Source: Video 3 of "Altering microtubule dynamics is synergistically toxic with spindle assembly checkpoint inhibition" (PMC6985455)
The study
The authors screen small-molecule drugs on human cell lines that are aneuploid or that missegregate chromosomes, and follow up on selected compounds, including the Src kinase inhibitor SKI606. One follow-up is live imaging of microtubules in several cell lines, with and without SKI606.

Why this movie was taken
It is the HCT116 movie without SKI606, to be compared with a treated HCT116 movie and with other cell lines. HCT116 is a diploid human cancer cell line described as chromosomally stable. The cells express EB3-GFP, which labels the growing plus-end tips of microtubules; brighter grey means more EB3-GFP. The measurements it belongs to were made in mitosis, tracking 20 randomly chosen microtubules per cell in 20 cells per condition. Single panel, one channel, 16 frames of 219 by 218 pixels. Each frame is a maximum projection of a z-stack; the measurements used individual z-planes. Frame interval and scale are not given, and no clock or scale bar is visible in the two frames checked.

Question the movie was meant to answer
Where are the EB3-GFP-labelled microtubule tips in this cell, and how, in which direction and how fast do they move over time?

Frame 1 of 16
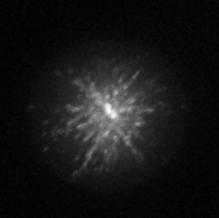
This HCT116 cell has organised its microtubules into a single radial aster around two touching, intensely EB3-GFP-rich foci, most likely a pair of centrosomes that have not separated. Centrosomes nucleate microtubules from γ-tubulin complexes, leaving minus ends near the centre and plus ends pointing outward. EB3 recognises the nucleotide-dependent tubulin structure just behind a growing plus end and exchanges there within seconds, so it forms a comet that vanishes when growth stops; shrinking microtubules go largely unmarked. The short dashes aligned with the radii, in every direction, are therefore probably growing tips, and the longer beaded streaks probably several tips following one another along a bundle or overlapping in the projection. The crowded centre fits high nucleation, although EB3 also accumulates at centrosomes themselves.

No two-poled spindle is visible, and the cell is probably held monopolar on purpose. In a very similar assay, HCT116 cells expressing EB3-GFP were blocked in prometaphase with the Eg5 inhibitor dimethylenastron before their tips were tracked (PMC7723298). No inhibitor is mentioned for this movie, so early mitosis or a spindle viewed nearly end-on stay possible.

The movie asks how fast these plus ends grow without SKI606. In other work, abnormally fast mitotic growth has been linked to chromosome missegregation (PMC7808936), so this stable line offers a baseline. One frame cannot yet show direction or speed.

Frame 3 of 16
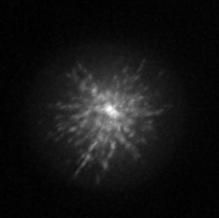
The microtubules are growing outward from the shared centre, and the movement of their EB3-GFP-marked tips supports the earlier reading of the dashes as growing plus ends. Several can be provisionally followed through successive frames, each step about a comet length or less: one on each side of the aster, one below the foci, and the end of the long radial streak at its upper edge, which also fades. That fading could mean growth stopped, EB3 was lost or the tip left the imaged volume.

Near the rim, the outermost ends are lost faster than they are replaced: the isolated comets farthest out on the left and lower left disappear, and the bright growing ends in the outer zone become fewer. Turnover is therefore uneven even over two steps. The long lower-left track stays occupied with its beads rearranged; new tips are probably following older ones along a bundle, though the projection can merge neighbours.

The two foci remain touching, and the inner aster stays densely filled, so nucleation and growth probably continue while older ends stop or shrink. No pole separation is visible, and this short interval cannot distinguish early mitosis, a monopolar block or an end-on spindle.

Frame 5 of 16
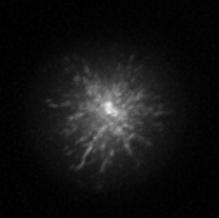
Growth continues outward, and some tips can now be followed across consecutive frames. A comet up and to the left of the foci advances along its radius in two similar steps, each about a comet length or less, and the pair below the foci also moves outward, though by smaller steps. Those unequal steps need not mean different growth rates, because a microtubule tilted along the imaging axis appears slower in projection.

The lower-left bundle has lost its outermost EB3-GFP while its labelled path now reaches almost to the centre and looks bent. Probably the leading tips stopped growing or left the volume as younger ones entered behind them; the bend could be a flexed bundle or neighbouring microtubules overlapping.

The paired foci look slightly more distinct and angled, with one lobe shifted a little, but they still touch. Slight rotation or local EB3 turnover could do this, so it is not evidence of pole separation. The aster keeps its extent, consistent with continuing nucleation and turnover.

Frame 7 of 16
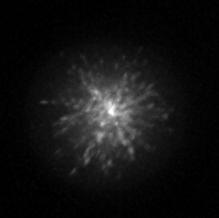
Individual microtubules keep growing outward, and several plus ends can now be followed through the whole interval. EB3-GFP comets at the far left, at the upper edge and below the foci each advance along their radii in two similar steps, roughly a comet length or less. That fits steady polymerisation, although true speed still needs the frame interval, scale and tilt.

The lower-left bundle now breaks into separate EB3-GFP clusters, with its leading tip pulling ahead and a gap opening behind. This strengthens the idea of several growing ends in file: EB3 has probably left the older lattice between them. By contrast, the end of the lower-right track barely advances while EB3-GFP fills in behind it. Its microtubules could be pausing, growing obliquely in depth or being replaced by followers.

The paired foci look less distinct, with the lower one now brighter, so their clearer outline earlier was not a step towards separation. The array remains a single aster.

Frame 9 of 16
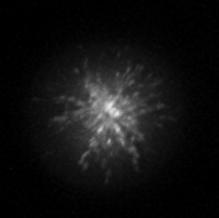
Growing microtubules are reaching the edge of the aster and some are losing EB3-GFP there, while others keep extending. The far-left comet moves farther out but is faint by the end, and the leading lower-left tip advances, thins and then disappears. EB3 leaves when growth stops, so both could be pausing or starting to shrink, though leaving the imaged volume would look the same. The comet farthest below the foci keeps moving outward in two similar steps.

The lower-right track now extends clearly, so its earlier near-stall was not a lasting arrest. Nearer the foci, a bright cluster on each lower arm moves out by smaller steps; probably these microtubules tilt in depth, or successive tips are blurring together.

The paired foci are again distinct along a diagonal but still touch. Their outline has sharpened and blurred before, so rotation or changing EB3 remains as likely as separation, and no second aster has formed.

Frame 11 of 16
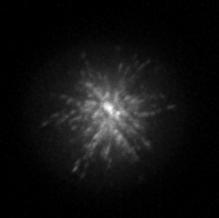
Microtubules are still growing outward, and the oldest tips at the rim are being lost while those behind them advance. The short EB3-GFP comet straight below the foci moves along its radius in two nearly equal steps, lengthening as it goes. The comet at the right edge does the same, and the left and lower-left leading tips also extend. Such regular steps fit steady tubulin addition.

The comet farthest below the foci, last seen advancing, has gone, as has the faint far-left one; they have probably switched to pausing or shrinking, or left the imaged volume. The lower-right track now ends closer to the centre, but a faint spot beyond it continues outward, so its leading tip may still be growing with less EB3-GFP or out of focus. Bright clusters on both lower arms have spread into dimmer tracks, as expected if closely spaced tips separate.

The upper focus is now the brighter one, reversing the earlier balance, yet the pair still touches. The single aster persists by turnover.

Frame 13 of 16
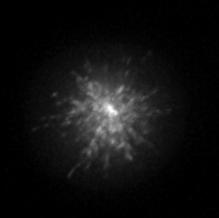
The aster keeps renewing itself, with older plus ends fading at the rim while younger ones fill the zone around the foci. The leading left tip advances in two similar steps and dims, and the upper-right tip also fades as it moves out. The comet at the right edge has dimmed, and the faint spot now near its path lies slightly closer in, so it may be a follower. EB3 fades when growth slows or stops, but leaving the imaged volume looks alike.

The lower-left leading tip advances by shorter steps, loses about half its EB3-GFP contrast, and its labelled track now curves. Its end lies within about two comet lengths of the cell margin, which the haze of unbound EB3-GFP outlines, so the microtubule may be bending against the cortex; contact itself is not visible, and tilt could also shorten its steps. Nearer the foci, a short bright comet stands out at upper right, and the lower arms have broken into clusters, probably staggered tips overlapping.

The foci look like two equal lobes midway, then blend again. That reversal argues against steady pole separation.

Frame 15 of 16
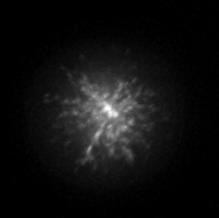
The aster exchanges its brightest outermost ends for younger ones, one tip at a time. The curved lower-left comet disappears in one step, leaving a faint follower closer in; the far-left tip goes too, while the right-edge tip advances once more before it is lost. Other tips move into the outer zone, so the number of growing ends there does not fall and this is turnover, not a collapse of the aster. The lower-left comet had curved close to the cell margin. In reconstituted microtubules, growing against a barrier promotes the switch to shrinkage (PMC6035287), so cortical contact is a reasonable guess; leaving the imaged volume remains possible.

Inside the rim, the lower-left arm first fills with EB3-GFP as one straight streak, then breaks into separate bright comets with a gap between them. Most likely several microtubules grew out at slightly different times along a shared path. The isolated left spot moves outward in two similar steps and ends as a pair, while an upper-edge tip advances more slowly and fades.

The foci again resolve into two touching lobes, no more than their earlier back-and-forth, so the single aster persists.

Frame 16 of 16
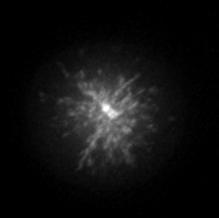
The aster ends the movie still growing outward from its shared centre. On the lower-left arm, the two bright EB3-GFP clusters give way to about three dimmer ones on a thin, almost continuous streak. The clusters cannot be matched one to one, so this step gives no growth rate for them; probably the earlier tips moved on while later ones filled the gap. The isolated pair at far left moves outward by about a comet length and keeps most of its signal, so those microtubules are probably still growing. At upper left, the end of a thin track also moves a little farther out.

At upper right, microtubules form straighter, thinner tracks, one much longer than a single comet. One tip is unlikely to have traced it in one step; staggered tips along a shared path, or microtubules coming into focus, fit better.

The upper focus is brighter, but the pair still touches at about the same spacing. The movie therefore shows outward growth with turnover, but no bipolar spindle; absolute speed needs the missing frame interval and scale.

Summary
This HCT116 cell maintains one radial microtubule aster by continuously replacing its growing ends. Its two touching, EB3-GFP-rich foci are probably centrosomes that nucleate microtubules and hold minus ends near the centre, while plus ends grow outward. EB3 binds only near growing tips, so each comet reports polymerisation, and older lattice and shrinking microtubules go largely unmarked.

Outward growth runs at nearly the same pace from first frame to last. From frames 1 to 3 the outer zone lost ends faster than it gained them, and by frame 4 it had largely refilled. To frame 7, individual tips advanced along their radii and the lower-left track broke into separate comets, probably several microtubules growing in file. From frames 9 to 15, comets at the rim faded or vanished one by one, including a curved lower-left one, while younger ones replaced them. Loss could mean pausing, shrinkage or leaving the imaged volume; bleaching adds a slow general dimming. The foci varied in outline and brightness but stayed together, and no bipolar spindle appeared. If the cell was imaged every 2 s, as in a very similar assay (PMC7723298), the movie spans only about half a minute.

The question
The movie answers this largely, except for absolute speed. EB3-GFP-labelled tips surround the paired foci and are densest near them. Nearly all measurable movement is outward and roughly radial. The typical step is about 4 pixels per frame, roughly three quarters of a comet length or 2.5% of the cell's diameter, and it barely changes over the 15 intervals; at that pace a tip would need about 20 frames to grow from the foci to the cell margin. Individual tips vary: some tracks slowed or curved (frames 7 and 13). Speed in micrometres per minute needs the frame interval and scale, and projection understates the speed of tilted microtubules and merges neighbours. One untreated cell cannot show any SKI606 effect.

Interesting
1. The paired foci never separate (frames 1–16); their spacing fluctuates without a trend. The cell is probably held monopolar by an Eg5 inhibitor: cells in four other movies of this study, from several lines, also show one radial array around a compact centre, and a very similar assay used dimethylenastron for this purpose (PMC7723298). I am fairly confident, though no inhibitor is mentioned here and so short a movie would miss slow separation. Centrin and DNA labels, longer imaging and inhibitor washout would test it.

2. Growing tips repeatedly occupy the lower-left path (frames 1, 5, 9, 13 and 16). Bundling, or new microtubules branching from older ones, could guide them; chance reuse of a crowded direction is possible. Confidence is moderate for reuse, low for mechanism. Tubulin co-labelling, single-plane imaging and augmin depletion would test it.

3. A lower-left tip slows, dims and curves close to the cell margin at frame 13 and is gone at frame 14. It may have met the cortex and switched to shrinkage, as microtubules stalled at barriers do in vitro (PMC6035287), but could have left the volume. Confidence is low to moderate. Membrane and tubulin labels with fast volumetric imaging would show whether contact precedes shrinkage.

